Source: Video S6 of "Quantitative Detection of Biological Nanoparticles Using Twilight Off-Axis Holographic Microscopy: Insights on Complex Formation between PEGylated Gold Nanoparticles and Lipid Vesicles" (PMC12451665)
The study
The authors coat gold nanoparticles (AuNPs, about 25 nm radius) with PEG and a little biotin-PEG, attach streptavidin, and test how preparation affects their binding to biotin targets. No cells are filmed.

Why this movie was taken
It is one of six comparing two PEG backgrounds and three streptavidin excesses. Here the inert PEG is 3 kDa, the biotin-PEG is 5 kDa (about 5 biotins per AuNP), and streptavidin was used at 1000:1 over biotin ("Prep. High"). Particles flow over a silica waveguide chip coated with PLL-g-PEG carrying 10% PLL-g-PEG-biotin. Waveguide scattering microscopy, single grey-scale panel, no fluorescent label: bright spots are light scattered by AuNPs at the surface. Samples were injected sequentially at 10 µL/min for 1 min, then PBS. Analysed field 220 × 220 µm. Methods state 0.5 frames/s for 300 frames, which does not match this file, so timing is uncertain; no clock or scale bar.

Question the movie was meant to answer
How do these nanoparticles behave at the biotinylated surface, do they bind or pass by, and at what rate?

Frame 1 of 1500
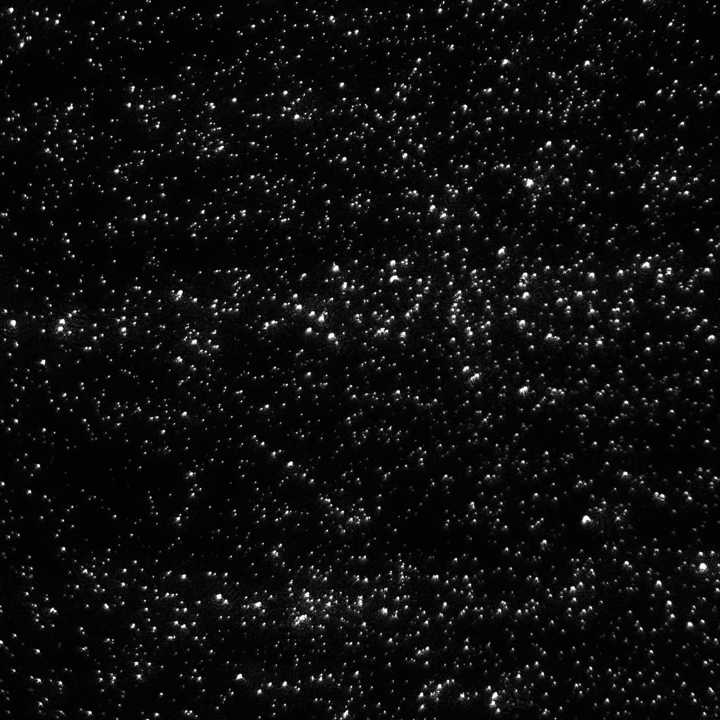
The system is a synthetic recognition pair: streptavidin-bearing gold nanoparticles flowing over a biotinylated polymer film. Each AuNP carries a 3 kDa PEG brush that resists nonspecific sticking, and about five longer 5 kDa PEG tethers should hold biotin beyond the brush. At 1000:1 excess, streptavidin probably caps these biotins individually, leaving sites free for surface biotin; scarcer streptavidin could instead bridge two biotins on one particle or crosslink particles. On the chip, polylysine anchors PLL-g-PEG to silica, its PEG limits adsorption, and the biotinylated fraction offers targets. Streptavidin-biotin bonds are known to be nearly irreversible on this timescale, so specific capture should make particles stop and stay. Any free streptavidin left over could compete by occupying surface biotin.

The surface is already populated: roughly three thousand discrete scatterers lie within the waveguide's shallow evanescent field. They are not this sample's particles. Companion Video S5, the medium-streptavidin preparation, was filmed on the same patch of film, and about 99% of the brightest scatterers here already sit in the same places at its end. They are therefore particles held from earlier injections, mixed with any fixed chip scatterers. The few much brighter spots may be clusters or larger particles, though uneven guided light also changes brightness and could account for the sparser-looking bands. Binding by the present particles must be judged as persistent arrivals above this inherited population.

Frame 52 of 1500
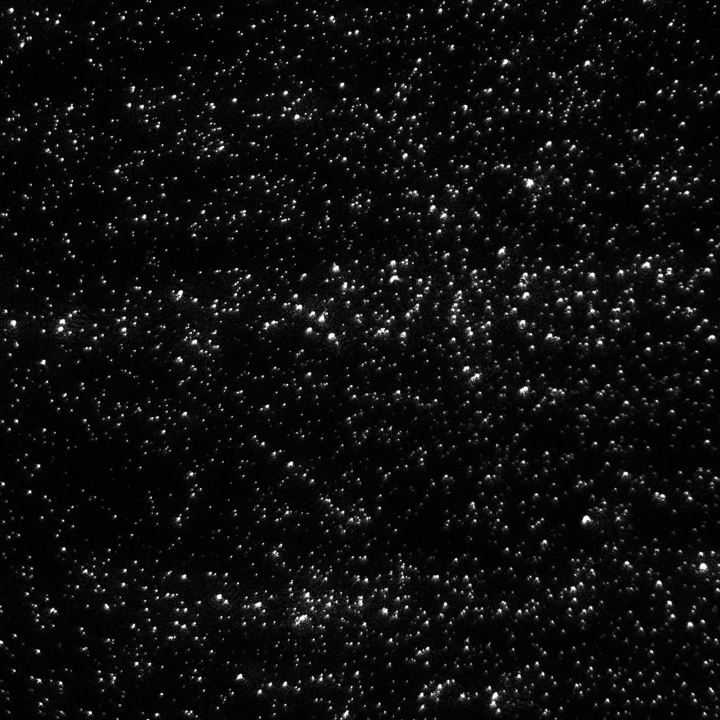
The starting scatterers stay locked to the surface: the same constellation, including the bright spots and the fainter ones between them, persists in place throughout, with no clear arrivals, departures or drift along the flow. That rules out passing particles as a major part of this population, since a free 25 nm-radius AuNP would diffuse or be carried out of the evanescent field quickly. The slight overall changes in brightness are shared by neighbouring spots, so they probably reflect guided light rather than binding.

Firm retention fits AuNPs held by streptavidin-biotin bonds, perhaps several per particle, but nonspecifically stuck particles or fixed chip scatterers would look the same. The absence of visible net capture most likely means that new particles have not yet reached the surface, or that few are being delivered. Surface biotin already blocked by free streptavidin is another possibility. This stretch therefore serves as a stable baseline, and says little yet about the binding rate.

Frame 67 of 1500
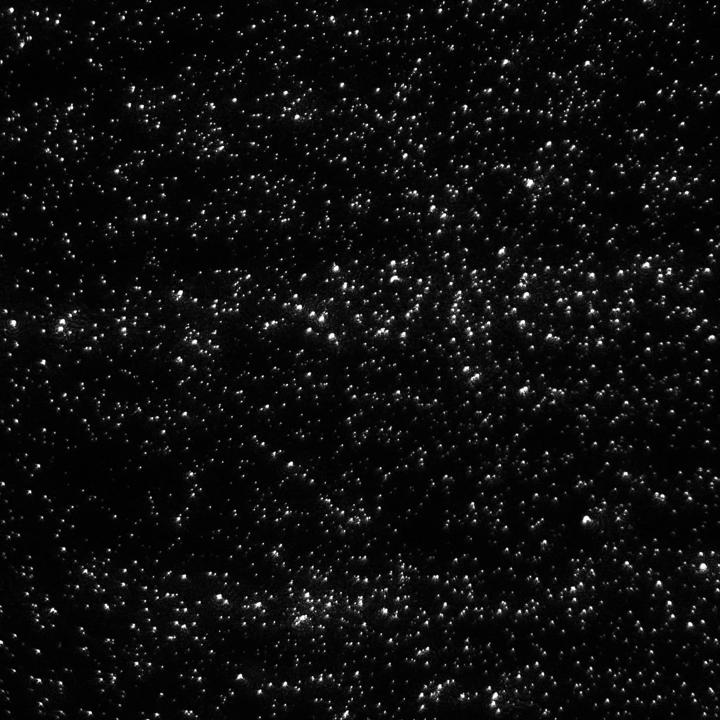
The particles remain captured, with no resolvable net binding or release: the same constellation of scatterers, including the faint ones and the tight groups, is recovered in place at the end of the interval. In between, nearly all of them swell into dim, fan-shaped smears and then sharpen again. This is a passing loss of focus, so it should not be read as aggregation or as particles lifting off the film. It may also contribute to the shared brightness changes I earlier put down to guided light alone.

A brief mechanical shift of the chip, perhaps from a pressure change or valve switch at an injection, could cause the defocus, but the movie does not show one. If flow did change, the particles' unchanged positions would fit firm, possibly multivalent streptavidin-biotin anchoring, though nonspecific adhesion could resist it as well. Slow capture of a few dim particles could have been missed during the blur, so this interval gives no usable binding rate.

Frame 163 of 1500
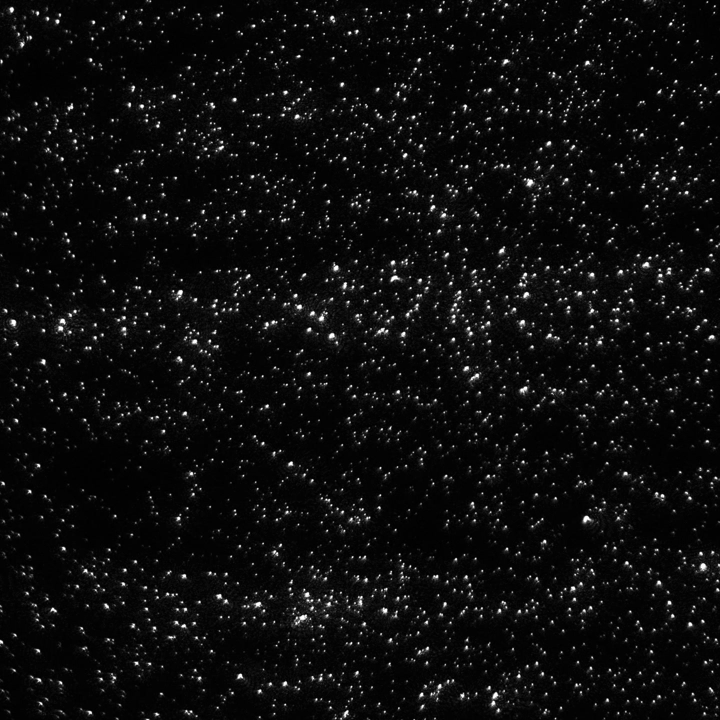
Capture of this sample begins at the very end of the interval. For most of this sharply focused stretch the same scatterers keep their places, singles and tight groups alike, and none arrives or leaves. The whole population then jolts slightly near frame 148, and at frames 160 and 163 five new scatterers appear abruptly at separate places and stay. Neighbouring spots don't brighten with them, so these look like single AuNPs stopping on the film.

The timing suggests that the jolt marks a valve or pressure change as the sample enters, although the movie doesn't report the flow. The empty stretch beforehand then reflects an absence of particles, so it says nothing about weak binding. The lack of release until now fits streptavidin-biotin anchoring of the earlier particles, but fixed chip scatterers would persist just as well. Five arrivals show that at least some film biotins are still open after the previous injections, if the stops are specific.

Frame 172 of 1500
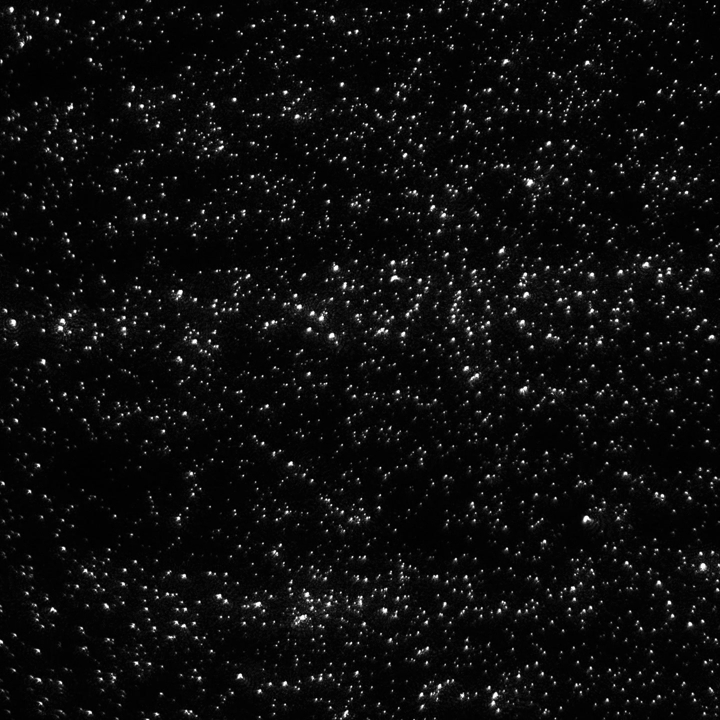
The film keeps gaining particles. Over this short interval six more scatterers appear at scattered positions, each complete within one image, and keep their places. One bright starting scatterer near the edge of the field also vanishes completely and doesn't return, so retention is strong without being absolute. A brief shared dimming and a small shift accompany these events, but they reverse, and only the individual changes last.

The arrivals fit AuNPs whose streptavidin finds surface biotin on contact. The lost scatterer could be a particle or small cluster held weakly or nonspecifically, perhaps dislodged by the same disturbance; that is a guess. A particle on a single flexible PEG-biotin tether could swivel only over tens of nanometres, well below what these images resolve, so staying in place does not distinguish one streptavidin-biotin bond from several. The new arrivals don't move after stopping, which argues against rolling or hopping between surface biotins over visible distances.

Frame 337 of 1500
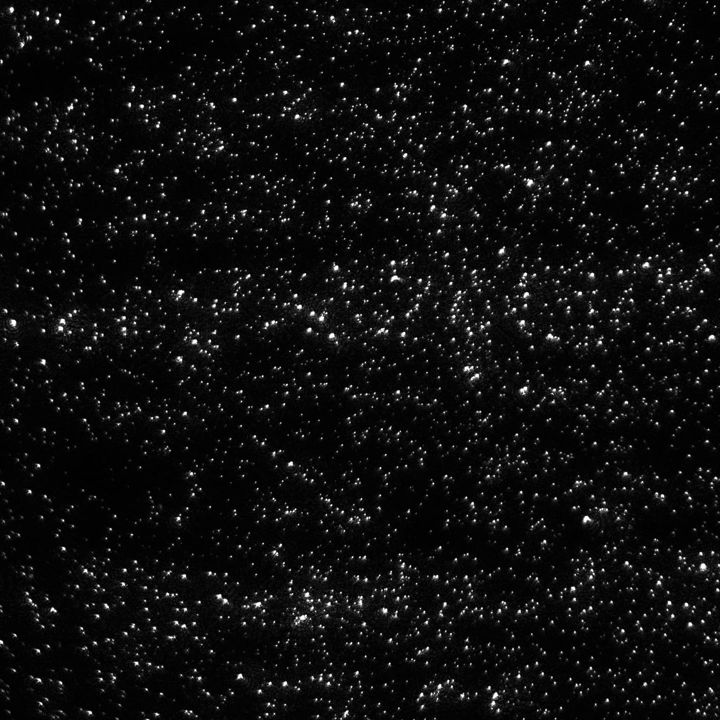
The surface is now capturing particles quickly: about 270 lasting arrivals accumulate in this interval, where I count only eleven before it. The pace rises from roughly three per camera image near frame 200 to about ten near frame 275 and around fourteen after frame 300. Each arrival is a single step, complete within one image, and the new scatterer then holds its place and brightness, as expected for an AuNP that stops on first contact and stays. From about frame 250 arrivals are commoner toward one flank of the field, about twice as many as on the opposite flank. The particle plug therefore probably reaches that flank first, as a sideways difference in flow speed would cause.

Streptavidin on the AuNP finding free surface biotin would explain the arrests, and leftover free streptavidin evidently hasn't blocked every target. Nonspecific sticking would look similar without a biotin-free control. Release is rare: two bright starting scatterers drop away abruptly. A few faint spots also flash for a single image and are gone, about one per image, so most particles seen at the surface here stay.

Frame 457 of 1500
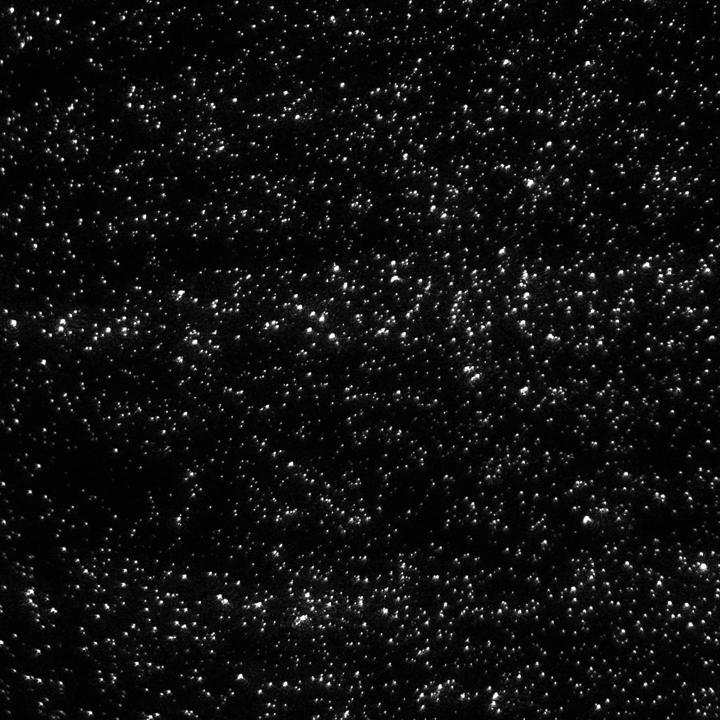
Capture continues at close to its fastest and then begins to ease: about 220 further particles stop on the film in this interval. The pace falls from about 14 per camera image before frame 350 to nearly 9 by frame 400 and 4 approaching frame 450. In the sparse, dimly lit region, isolated scatterers appear abruptly where there were none, then keep their places, and small groups gain members. Neighbouring particles don't brighten with them, so these are real arrivals. They now spread evenly across the field, so the earlier lead of one flank has gone.

The sudden arrest fits AuNPs diffusing out of the flow and catching surface biotin through their streptavidin, although nonspecific sticking could also arrest them. Release stays rare, with one clear departure, of a particle captured earlier in the movie. One particle that arrives near frame 409 stays in place but flickers several-fold in brightness, unlike its neighbours. It may be an elongated particle or pair swivelling on a loose tether. The easing could mean that the plug is passing or that accessible biotins are filling; the movie doesn't report either directly.

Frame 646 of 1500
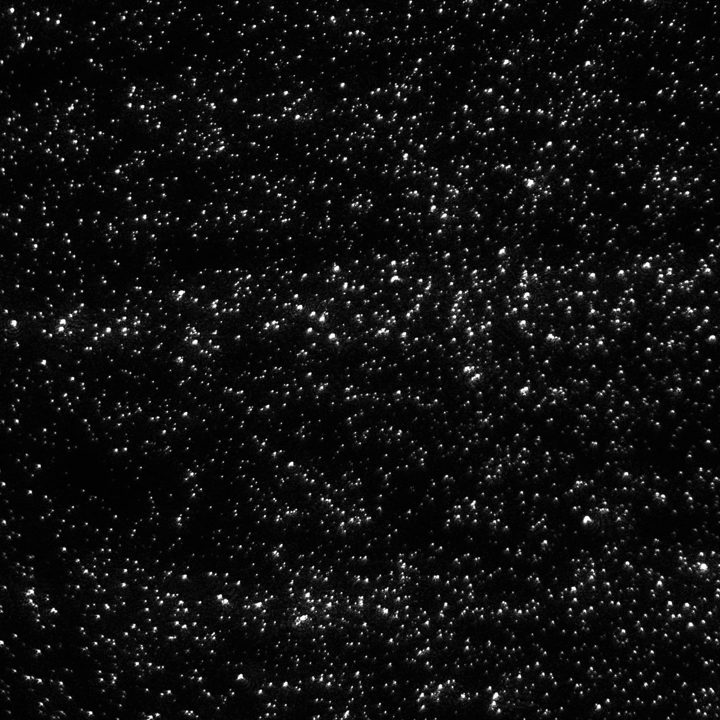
Capture slows sharply: about 58 more particles stop on the film, mostly before frame 530, against some 220 in the previous, shorter interval. The pace falls to about one arrival per camera image or fewer. The decline is uneven, because nearly two thirds of the arrivals between frames 457 and 550 fall on the flank that was slower to fill at first. Near its start, around frames 457–466, the whole population shifts slightly and dims by about 15% together. This is optical or mechanical, perhaps a switch back to buffer, and no wave of release follows it.

Late capture on one flank fits the tail of a particle plug, held back where flow across the channel is slower. General exhaustion of biotin should not leave one side still catching particles, unless free streptavidin spread just as unevenly. With so little of the film visibly covered, physical crowding is unlikely to limit capture. Only two particles clearly leave, one from the starting population and one faint one captured earlier in the movie, so retention remains nearly complete.

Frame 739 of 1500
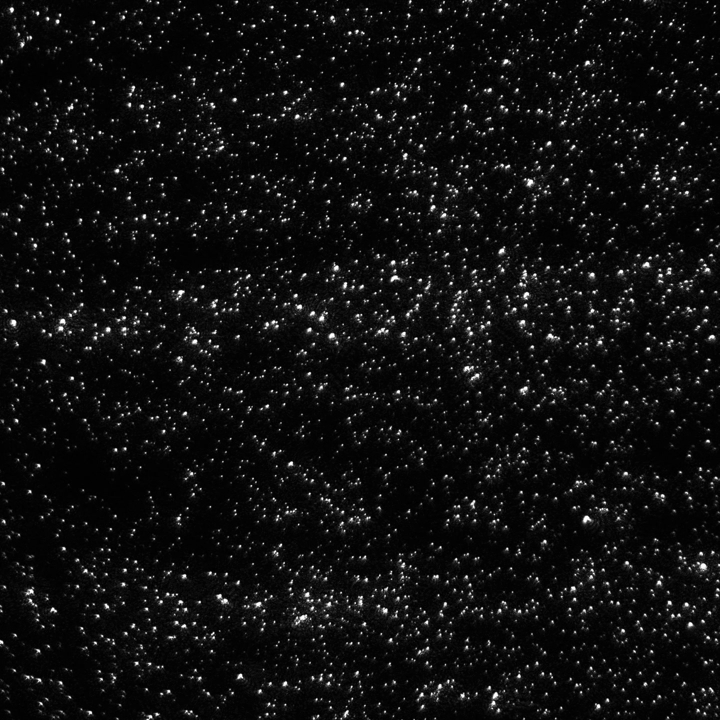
The film now exchanges a few particles instead of filling. About seven scatterers arrive and stay, most of them on the late-filling flank, including a bright one in a nearly empty area near frame 688. Two vanish completely and a third loses most of its brightness. One of those that vanish had been captured earlier in this movie, so at least one arrested AuNP was held only for a time. The dense band, the bright close groups and the faint singles between them otherwise persist, while slight brightness changes shared by neighbours point to guided light or focus.

The trickle of arrivals fits the dilute tail of the plug. The lone departures could be particles on a single stressed bond or ones stuck nonspecifically; one event can't tell them apart.

The bright groups do not visibly grow, so bound AuNPs are not acting as obvious seeds for aggregation. That fits the 1000:1 preparation: if streptavidin has capped nearly every biotin on the particles, one particle's streptavidin would find few free biotins on another. With so few arrivals, though, this is only weak support.

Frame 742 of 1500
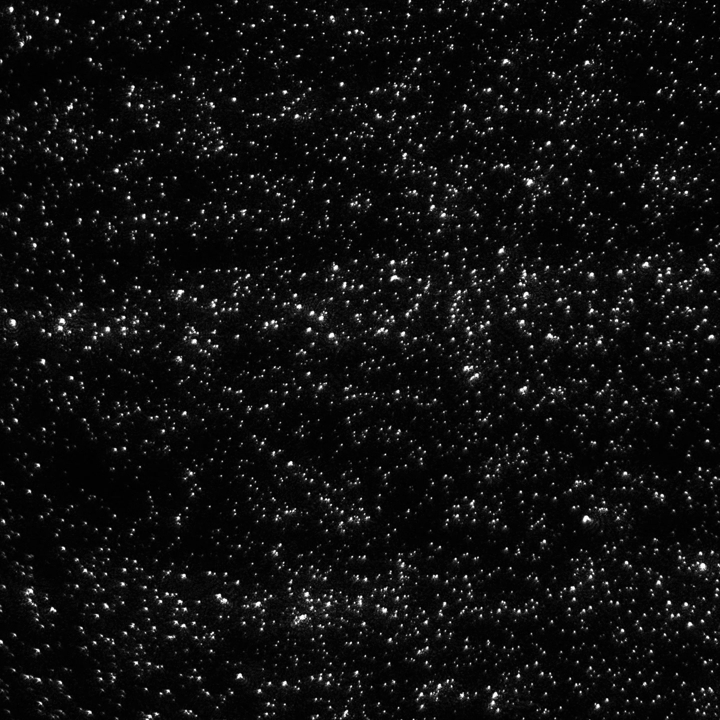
The captured particles remain bound, with no arrival or release between these two successive camera images. The bright pair, the tight groups around it and the faint singles between them all recur in the same arrangement. The slight displacement is shared by the whole population, so it is the chip or image moving and not particles sliding along the film.

Closely spaced images are the best chance of catching short-lived contacts, and no scatterer stands out as appearing and then leaving. Such visits can be seen by this method: in the companion movie of the low-streptavidin 5 kDa preparation, many particles cross the film as brief spots or short streaks. Their absence here suggests that few particles are now near the surface, rather than many touching and failing to bind. It doesn't exclude faster or dimmer encounters lost among the crowded spots, and one image pair is too short to change the capture rate.

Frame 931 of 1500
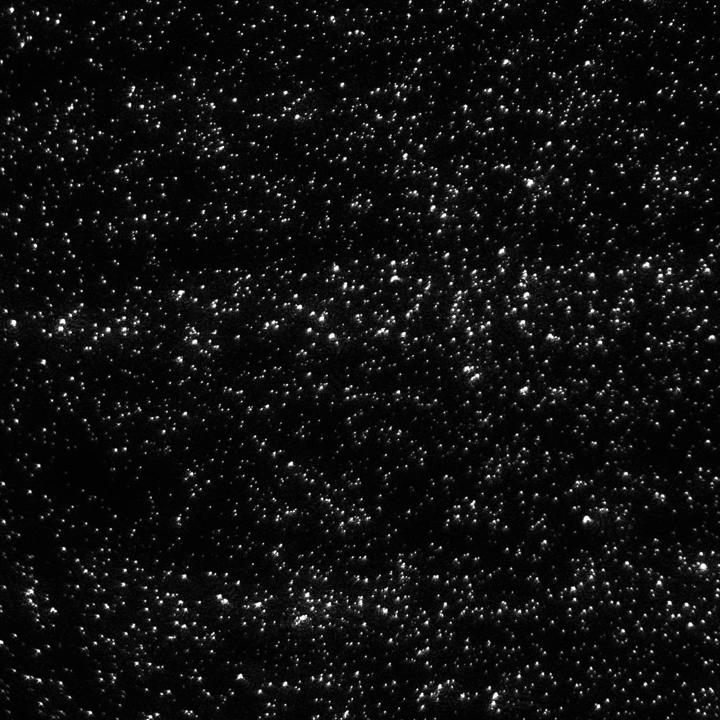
The film is close to balance, with a slow trickle of capture and a slightly slower trickle of release. Over this much longer interval about nine particles arrive and stay, mostly on the late-filling flank, and four scatterers vanish in single steps without returning. The bright close pair, the particles strung out beside it and the faint singles in the sparser zone above all persist, and the small brightness changes they share come from guided light or focus.

Three of the four that leave had been captured earlier in this movie, although such newcomers make up less than a fifth of the population. Recently bound particles therefore seem less secure than older ones, perhaps because they still hang on one bond or hold nonspecifically, while weak members of the older population had already gone. The numbers are small.

Four losses from some 3,500 scatterers in 38 images would mean about 0.000015 per second at the stated 0.5 images per second. Streptavidin-biotin bonds in solution are reported to open at about 0.0000024 per second [PMC6394990], so retention is of the strong kind, with a few weaker holders.

The trickle of captures fits the end of a finite plug giving way to PBS. Fewer accessible biotins could look the same.

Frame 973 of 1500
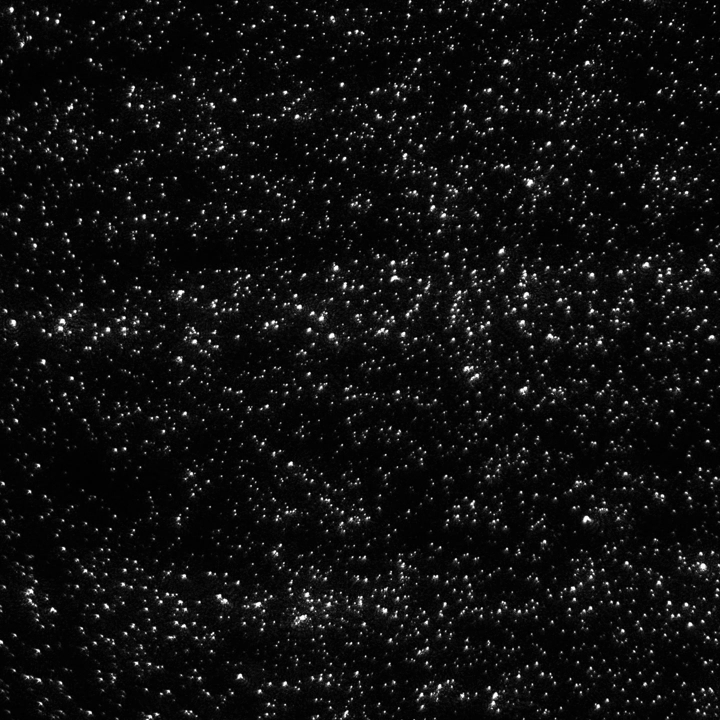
The trickle of capture continues: two particles arrive, near frames 940 and 964, and stay, both toward the late-filling side, while none leaves. The bright close pair, the tight curved row of particles near it and the faint singles in the sparser zone all keep their places. Small brightness changes come and go across many neighbours together, as expected from guided light or focus. Two arrivals show that some film biotins are still open, if the binding is specific, so supply looks more limiting than targets.

A steady image need not mean that the bonds themselves are static. A held AuNP could still be recruiting further surface biotins through its other streptavidins, if its flexible PEG tethers reach them. Drawing it a few nanometres closer to the film would probably brighten it by only a few percent in the evanescent field, less than the flicker here. Any such strengthening would therefore be invisible, and the movie supports lasting retention without revealing how many bonds provide it.

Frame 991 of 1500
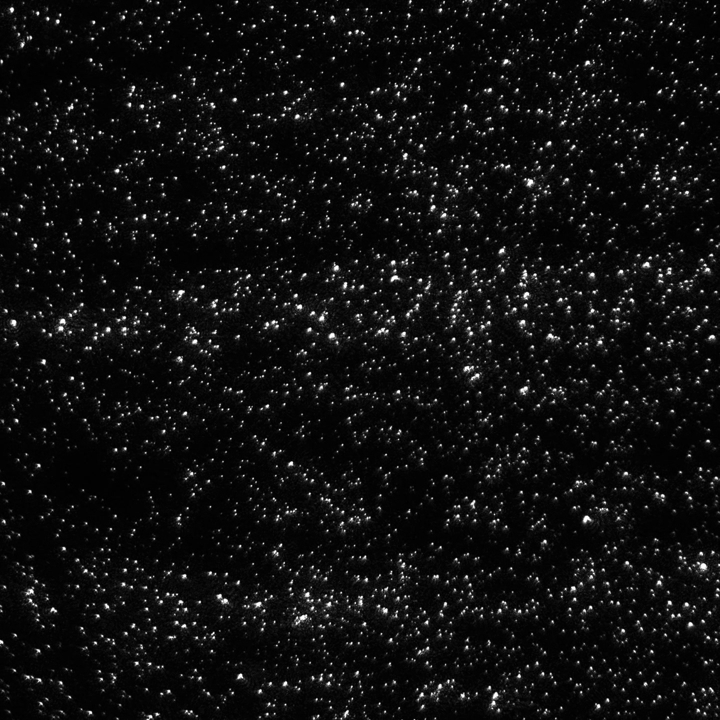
The captured particles remain bound and two more join them: midway, a scatterer appears beside a chain of particles on the late-filling flank and another in a sparse area on the same side, both in the same image, and both stay. The bright close pair, the curved row beside it and the faint singles above them are all still in place. Around the same time the whole population swells and brightens slightly, then sharpens again. This is a milder version of the earlier focus loss, and it can't create two lone spots that persist once focus returns.

Particles tethered through streptavidin-biotin should tolerate a small pressure or flow disturbance, because drag on a 25 nm-radius AuNP close to the surface is expected to be far below the force that quickly breaks that bond. Their unchanged positions fit this, although nonspecific adhesion could hold them too. A disturbance might have stirred leftover particles toward the film, but two arrivals could also coincide by chance, and the movie doesn't show whether flow changed at all.

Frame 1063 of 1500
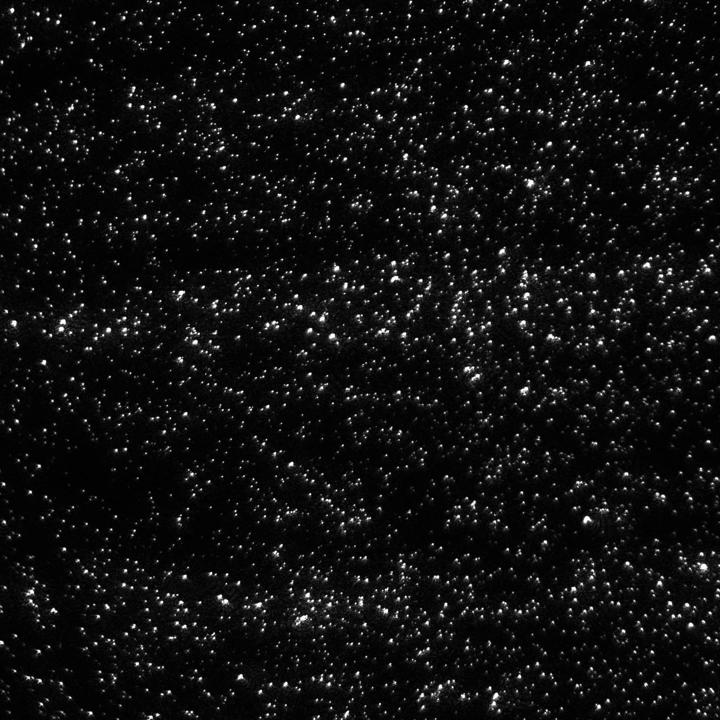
The film still gains the odd particle: after focus returns, three scatterers appear, near frames 1018, 1048 and 1060, and stay, while one from the starting population vanishes near frame 1009. All three lie on or next to the flank that has taken most of the late arrivals. The bright close pair, the curved row beside it and the faint singles above recur throughout, apart from small shifts that the whole population shares.

The bound AuNPs themselves could hardly have used up the targets. Some 3,500 particles across this field would sit about 4 µm apart on average, whereas a PLL-g-PEG film with 10% biotinylated polymer probably offers far more biotins than that. If targets are scarce, free streptavidin is the likelier cause. At 1000:1 over about five biotins per AuNP, preparation used roughly 5,000 streptavidins per particle, and any not washed away would diffuse to the film faster than the AuNPs and block it. The movie can't show unlabelled protein, but continuing captures mean that blocking is not complete where they land, so a nearly spent particle plug explains the low rate more simply.

